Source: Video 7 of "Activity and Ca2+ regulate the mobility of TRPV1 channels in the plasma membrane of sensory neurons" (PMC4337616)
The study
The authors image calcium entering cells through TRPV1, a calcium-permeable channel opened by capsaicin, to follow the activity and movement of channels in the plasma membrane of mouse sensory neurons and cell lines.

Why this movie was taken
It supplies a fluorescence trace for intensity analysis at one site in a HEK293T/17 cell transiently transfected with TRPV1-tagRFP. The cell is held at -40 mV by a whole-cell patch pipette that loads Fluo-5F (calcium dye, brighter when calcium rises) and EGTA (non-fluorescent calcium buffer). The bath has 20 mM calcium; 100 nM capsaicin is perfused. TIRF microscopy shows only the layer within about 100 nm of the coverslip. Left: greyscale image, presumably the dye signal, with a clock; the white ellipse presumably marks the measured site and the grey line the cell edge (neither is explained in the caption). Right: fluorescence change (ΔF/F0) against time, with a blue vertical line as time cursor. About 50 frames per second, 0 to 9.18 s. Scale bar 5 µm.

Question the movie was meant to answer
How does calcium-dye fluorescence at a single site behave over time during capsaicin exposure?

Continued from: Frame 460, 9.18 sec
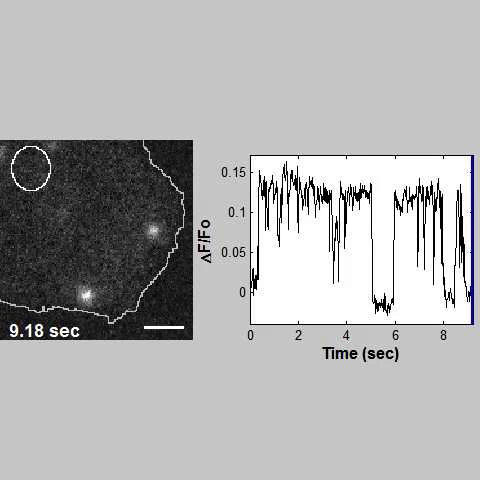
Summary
Capsaicin opens TRPV1, letting calcium flow down its electrochemical gradient into the clamped cell. Fluo-5F brightens beside the pore, while EGTA and diffusion confine the signal and clear it within tens of milliseconds of closure. Each spot therefore reports local gating, blurred over short times.

The measured site opened near 0.34 s and stayed mostly open until about 5.0 s, with partial dips and two near-complete closures around 3.43 and 3.64 s. It shut for about 0.9 s, reopened at 5.94 s, and stayed mostly open until about 7.9 s, interrupted by three deep dips of 20-40 ms. After roughly half a second shut, it opened unstably from about 8.5 s and was closed at the end. A second source about 2 µm away, also inside the ellipse, flashed twice: beside the open site at 4.98-5.00 s and alone at 5.54 s.

Elsewhere, the side-margin source was lit almost throughout. The lower-edge source was nearly continuous until 1.7 s, then burst, was reduced to brief flashes from about 3.4 to 7.7 s, and was mostly lit again to the end. Other sites flickered. These unmatched changes favour independent channels or small clusters over changes in voltage or capsaicin. The membrane between sources brightened slowly, so bleaching did not dominate; bulk calcium may have risen slightly, or dye was still loading.

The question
Fluorescence at the site switches repeatedly between near baseline and about 0.12, with sustained plateaus, brief incomplete dips and long closures. The movie shows this pattern clearly: the site is dark at 0.00, 5.44 and 9.18 s and lit at 2.40 s, while at 7.60 s it has just reopened after a closure of about 40 ms. The site was open for roughly 70% of the recording.

The movie only partly answers what produces the pattern. One dominant level at one position fits a single channel or a coupled group, but no channel count, single-channel current or capsaicin-free control is shown. Dips shorter than the dye and camera can resolve, and two spells of about 0.1 s at intermediate level, near 1.15 and 3.55 s, remain ambiguous between flickering closure, lower conductance and more than one channel.

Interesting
1. Sites differ greatly in open time under apparently shared conditions: the side-margin source is lit in about 99% of frames, the lower-edge one in about half, and the latter moves between long-open, bursting and mostly closed spells. This could reflect channel number, partial capsaicin occupancy or distinct gating modes. I am confident of the difference, not its cause. Counting tagRFP bleaching steps while varying capsaicin would help.

2. The measured, side-margin and lower-edge sources keep their positions to within about 0.3 µm, the first two of these tests spanning seconds and the lower-edge one returning to its place after long dark spells. Open channels may be anchored or slow-moving; alternatively, different channels could reopen in a fixed cluster. I am moderately sure that the sites are stable, although captions of the study's other movies describe mobile events too. Tracking tagRFP with Fluo-5F would follow channels while closed.

3. The measured site's main open periods shorten and deep dips appear more frequent late on. In other work, calcium entry through TRPV1 depletes the membrane lipid PI(4,5)P2 and lowers the channel's agonist sensitivity [PMC3279049], which could shorten openings at 100 nM capsaicin. Confidence is low with three periods, and the lower-edge source becomes more active late, which argues against a cell-wide change. Longer recordings comparing control and PI(4,5)P2-supplemented pipettes, plus single-channel patch recordings at low and high calcium, would test it.

